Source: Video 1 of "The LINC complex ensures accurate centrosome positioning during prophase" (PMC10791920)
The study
The authors use micropatterned surfaces, live imaging and 3D reconstruction to follow the cell outline, nucleus and centrosomes as cultured cells enter mitosis. They compare untransformed RPE-1 cells with two cancer cell lines, and test external and nuclear factors that might influence where the centrosomes lie.

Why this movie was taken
It is the reference example, an RPE-1 cell with no added treatment, on a 10-µm-wide line of fibronectin. Histone H2B-GFP (magenta) marks chromatin; tubulin-RFP (grey) marks tubulin, and is the channel in which the centrosomes are followed. The large panel is the top view; the strips below and at the right are lateral projections. Spinning-disc confocal, 17 planes 0.5 µm apart, one frame every 20 s. The printed clock is min:sec, from -23:20 to 03:20; time zero is nuclear envelope permeabilization as set by the authors. Scale bar 10 µm (printed in the frame).

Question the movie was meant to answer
As the cell enters mitosis, what happens to its shape, to the orientation of its nucleus and to the position of its centrosomes, and how do these relate in time?

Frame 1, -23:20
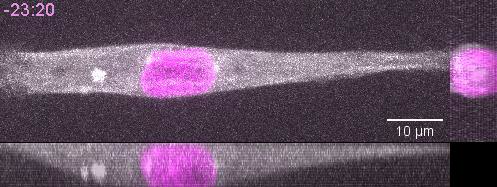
The system is an RPE-1 cell preparing to divide while still stretched along its adhesive fibronectin line. Its two centrosomes, duplicated earlier in the cycle, will organise the spindle poles. In other work, kinesin-5 (Eg5) pushes them apart, while dynein recruited to nuclear pores in G2 keeps them tethered to the nucleus (PMC2850381). Meanwhile the cell loosens its adhesions and stiffens its actin cortex to round up. If these events are coordinated, the nucleus could give the centrosomes a reference surface before its envelope opens; the movie tests how cell shape, nuclear orientation and centrosome position relate in time.

The cell is now in late G2 or very early prophase: it has not rounded, and its body tapers into a long extension. The nucleus is elongated along the line, about 13 by 9 µm, probably because the narrow cell confines it. H2B is uneven but shows no distinct chromosomes. A small tubulin focus sits against each end of the nucleus, the two about 12.5 µm apart and nearly along the cell's long axis. These are probably the centrosomes, already separated. A larger, brighter tubulin body about 8 µm away in the cytoplasm, with a fainter companion, touches no nucleus and shows no radiating microtubules, so it is a poorer candidate.

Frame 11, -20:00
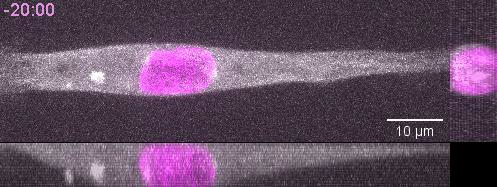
The centrosomes hold opposite ends of the nucleus while the cell stays spread, so they had separated before filming began. The two perinuclear foci remain 12.5–13 µm apart and within about 15° of the cell's long axis. Eg5 may have driven that separation, but this interval shows its outcome rather than the process.

Only the near focus, on the side of the bright cytoplasmic bodies, clearly changes. It slips about 1 µm along its end of the nucleus, away from the presumed substrate side, and its tubulin signal falls by about a quarter. Motors on the envelope could move it; the dimming could mean fewer microtubules or a less favourable focal level. The movie cannot distinguish these.

The fainter cytoplasmic body drifts about 2.5 µm farther from its brighter companion along the cell. Neither touches the nucleus, so this is more likely ordinary transport of tubulin-rich bodies than centrosome separation.

The nucleus remains elongated along the line, without distinct chromosomes, and the extensions do not retract: pole placement at the nuclear ends needed no rounding here.

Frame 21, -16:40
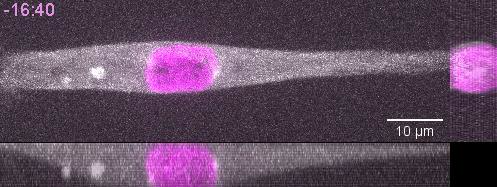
The nucleus and its centrosomes behave as one unit, while tubulin lying over the nucleus fades. When the nucleus moves almost 1 µm away from the cytoplasmic bodies by -18:40, the foci at both ends shift the same way by about half as much. Their spacing stays near 12.5 µm. This suggests that both are tethered to the envelope, as dynein at nuclear pores would achieve, although no motor is visible. The near focus slips about another micrometre away from the presumed substrate side and stays dim; the far one brightens modestly.

Tubulin signal over the nucleus falls from about half to about two fifths of the cytoplasmic level. Interphase microtubules above or below the nucleus may be disassembling, as Cdk1 activity promotes in HeLa cells (PMC5778756), but a nucleus growing taller would also displace cytoplasm from view.

The nucleus becomes about half a micrometre shorter without widening, and H2B-poor patches, probably nucleoli, are clearer at -16:40, with no distinct chromosomes. The body remains spread, but the long extension narrows slightly, from about 5.5 to 4.7 µm midway along, so retraction may be starting.

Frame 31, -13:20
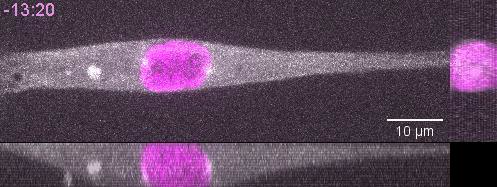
The centrosomes travel with the nucleus, further evidence that they are held to its envelope. The nucleus moves about 1 µm toward the cytoplasmic bodies, mostly by -15:20, reversing its earlier shift, and the foci at its two ends move with it by about the same amount. Their spacing eases from about 12.2 to 11.8 µm, and they stay within about 15° of the cell's long axis.

Both centrosomes brighten in the tubulin channel, the near one after its earlier dimming. Rising microtubule nucleation would explain this, though for the near one a better focal level could contribute. Its climb away from the presumed substrate side has stopped.

The nucleus widens slightly across the cell, from about 8.7 to 9.5 µm, while its length barely changes, as expected if lateral confinement begins to relax. H2B-poor patches stay clear, and distinct chromosomes are still not visible.

The long extension thins from nearly 4 to about 3 µm near the far edge of the field, so retraction is probably under way there, although the cell body remains elongated and no thicker. Loosening thus starts at the extension before the body rounds.

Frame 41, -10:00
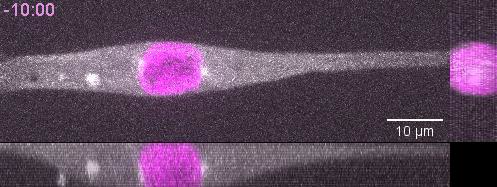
The nucleus is losing its elongation along the line, and the centrosomes at its two ends come closer with it. The nucleus shortens from about 12.9 to 11.5 µm, mostly after -11:40, and widens by only a few tenths of a micrometre. Both tubulin foci stay at its ends, and their spacing changes little until about -10:40, then reaches about 11.5 µm. This fits attachment to the envelope, which dynein could provide as in other cells, though no motor is visible. Shortening could reflect falling tension along the line or a tilt; the nucleus reaches the limit of the imaged depth, so its height cannot settle this.

The foci gain a little tubulin signal and stand out more clearly, consistent with early prophase. The bright body in the cytoplasm stays 8–9 µm from the nucleus and does not change.

The long extension keeps narrowing, and the body's margin draws in where it meets the extension, so retraction is progressing. The body itself is no thicker, and the cell remains elongated. H2B still shows no distinct chromosomes.

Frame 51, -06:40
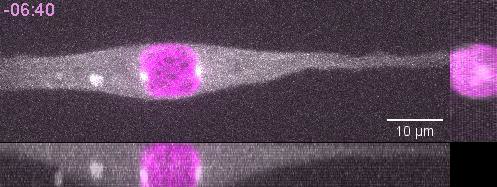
The centrosomes at the nuclear ends are probably maturing and being pulled more tightly onto the envelope, while the nucleus between them turns. Both tubulin foci brighten and sharpen, the far one from about -08:20 and the near one after -07:40. In other cells, rising Cdk1 and Plk1 activity recruits γ-tubulin at this stage and boosts microtubule nucleation. The bright body in the cytoplasm stays about 8 µm from the nucleus without brightening, which supports its exclusion as a centrosome.

Between -08:20 and -06:40 the H2B pattern turns by roughly 25–30° in the plane of view. The centrosome axis turns the same way but only about 10° over the whole interval, mainly because the near focus slides roughly 2 µm across its end. The nucleus may be dragging the centrosomes incompletely, or motors on the envelope may be rolling it beneath them. The pair ends almost opposite each other along the cell's long axis, about 10 µm apart as the nucleus shortens to about 11 µm. By -06:40 both sit in shallow dents in the H2B outline, consistent with dynein pulling on, or microtubules pressing against, the envelope.

H2B-poor areas break into smaller patches, suggesting condensation is under way. The long extension thins to about 2 µm and becomes wavy, suggesting retraction and lost tension.

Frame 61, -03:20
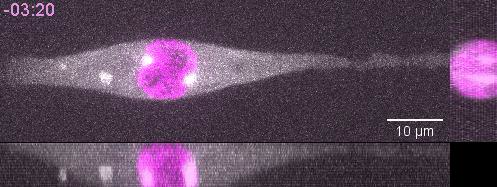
The centrosomes appear to be settling across the shorter axis of the nucleus while swinging off the cell's long axis. They hold the cell's axis until about -05:40, tilt roughly 10° by -05:00, pause, then swing faster after -04:20 to about 25°. Their spacing falls from about 10 to 8.5 µm as their dents in the chromatin outline deepen, consistent with dynein drawing them onto the envelope.

The nucleus passes through a nearly equal-sided outline around -04:40 and then becomes longest at right angles to the centrosome axis, as it widens across the cell from about 10 to 11 µm and bulges into two lobes. From -04:40 to -03:20 the H2B pattern turns by no more than about 5° while the centrosomes turn about 13°. The centrosomes are therefore probably sliding over the nucleus and remoulding it in this later part of the swing, rather than riding on a rotating nucleus; earlier, the pattern changes too much to tell.

The cell body thickens slightly, the near extension fades and narrows, and the cytoplasmic tubulin body moves about 2 µm closer to the nucleus, so retraction is under way. H2B grows coarser, but tubulin stays excluded from the nucleus, so the envelope probably remains a barrier.

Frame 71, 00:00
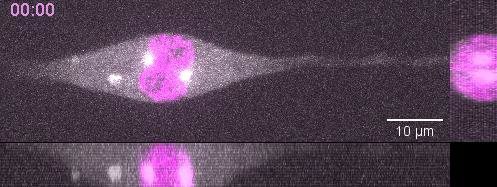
The nuclear barrier to tubulin fails during the second half of this interval, with the centrosomes already separated on opposite faces of the nucleus. Away from the centrosomes, tubulin over the chromatin holds at about 40% of the cytoplasmic level until -02:00, creeps up to about 60% by -00:40, then jumps to about 85% at 00:00. Leakage therefore probably begins a minute or so before the authors' time zero and accelerates through it, though microtubules growing over the nucleus may add to the early rise.

The swing has stopped: the centrosome axis stays about 25° off the cell's long axis while spacing falls steadily from about 8.5 to 7.3 µm. Their dents deepen into a chromatin waist. Dynein pulling them onto the envelope, or microtubules pushing it inward, would fit, as would the nucleus yielding as its lamina weakens.

The nucleus shortens along the line from about 11 to 10.5 µm and widens to about 12.4 µm, so it is now clearly longest across the cell, with the centrosomes across its short axis in this view. The cell body thickens by a similar amount as both extensions narrow and the cytoplasmic tubulin bodies move inward. Retraction probably relieves lateral confinement, yet permeabilization precedes full rounding.

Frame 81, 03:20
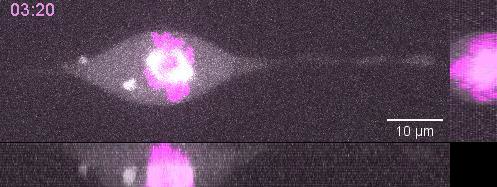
The cell has entered prometaphase, and its centrosomes are becoming poles of a compact spindle. Tubulin over the chromatin equals the cytoplasmic level by about 00:20 and exceeds it by 00:40, so soluble tubulin has mixed before a dense array appears. Strands then bridge the poles at 01:40, and the signal intensifies by 02:20 into thick, joined arrays that enclose a dimmer centre by 03:20. Growth from the centrosomes and Ran-dependent nucleation near chromatin could both contribute. Cytoplasmic tubulin dims meanwhile; in HeLa cells, dilution after permeabilization hastens loss of peripheral microtubules (PMC5778756), and the growing spindle also takes up tubulin.

The pole foci approach from about 7.3 to 6.1 µm by 02:20 and appear about 5.5 µm apart from 02:40, though they merge into a partly saturated array that blurs their positions. Their axis stays 20–30° off the cell's long axis. Loss of the nucleus as a spacer, or inward forces outweighing Eg5, could explain the approach; the side view shows them at similar heights, so vertical tilt is less likely.

Chromatin holds together until 01:40, then breaks into ragged clumps by 02:20, probably as microtubules capture chromosomes. It remains longest across the cell, so the geometry set in prophase is inherited by the early spindle.

Both extensions keep retracting and the body thickens to nearly 15 µm, but it is still lemon-shaped: centrosome positioning and early spindle assembly precede complete rounding here.

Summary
As this RPE-1 cell enters mitosis, it loosens its stretched shape while its centrosomes use the nucleus as a platform for building the spindle. From the first frame the probable centrosomes occupy opposite ends of a nucleus elongated along the line, about 12.5 µm apart, so their initial separation happened before filming. They move with the nucleus, as tethered bodies would. A brighter cytoplasmic pair never joins the nucleus or forms poles. The long extension narrows slowly from about -20:00, while the body keeps its width until about -10:00.

The centrosomes brighten further from about -08:20, consistent with maturation, as the chromatin pattern turns by about 25–30°. They indent the chromatin by -06:40, then swing to about 25° off the cell axis by -03:20. Spacing falls from about 11.5 µm at -10:00 to 7.3 µm at time zero, as the nucleus shortens along the line and widens across it. Dynein could hold them there, but forces were not measured. Tubulin begins entering the nuclear region a minute or so before time zero and equals the cytoplasmic level by 00:20; a compact spindle forms by 02:20–02:40 with poles about 6 to 5.5 µm apart. Rounding is incomplete at 03:20.

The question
The movie answers partly. The extensions retract first, and the body thickens later, from about 10 µm across at -10:00 to 13 µm at 00:00 and nearly 15 µm at 03:20. The nucleus changes from longest along the line (-23:20), through nearly equal-sided (about -07:00 to -04:40), to longest across it (00:00). The centrosomes start near the nuclear long axis and come to lie across its short axis in this view by about -04:40 to -03:20, before permeabilization and full rounding. They stay within about 25° of the cell axis, so much of this alignment comes from the nucleus changing shape around them, plus a small swing. Rotation alone does not explain it: during the later swing the chromatin pattern hardly turns while the centrosomes do, and the earlier nuclear turn went in the opposite sense to the swing. The movie gives order but not causes. The nucleus reaches the limit of the imaged depth, so its true shortest axis in 3D cannot be measured here, and one cell cannot show generality.

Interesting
1. The centrosomes sit in deepening chromatin dents from -06:40, before permeabilization. Microtubules or dynein may deform a softening nucleus and help weaken its envelope. The dents are clear; the cause is uncertain. Image lamin and envelope markers while blocking dynein's recruitment to the envelope or depolymerizing microtubules.

2. The poles move from about 7.3 to 5.5 µm apart after the envelope opens, by about 02:40. The nucleus may have acted as a spacer, or inward forces may briefly outweigh Eg5. I am moderately sure: the poles look similar in height, but their signals saturate and merge. Track labelled centrioles in 3D, with and without partial Eg5 inhibition.

3. Bright tubulin-RFP bodies persist in the cytoplasm and move inward with retraction, yet build no visible asters. The study's U2-OS movie shows similar bodies that also stay out of the spindle. They could be RFP aggregates, RFP-containing lysosomes or a midbody remnant. I am fairly sure they are not active centrosomes, but unsure of their identity. Stain for centrin, γ-tubulin, LAMP1 and midbody markers, and repeat with untagged tubulin.

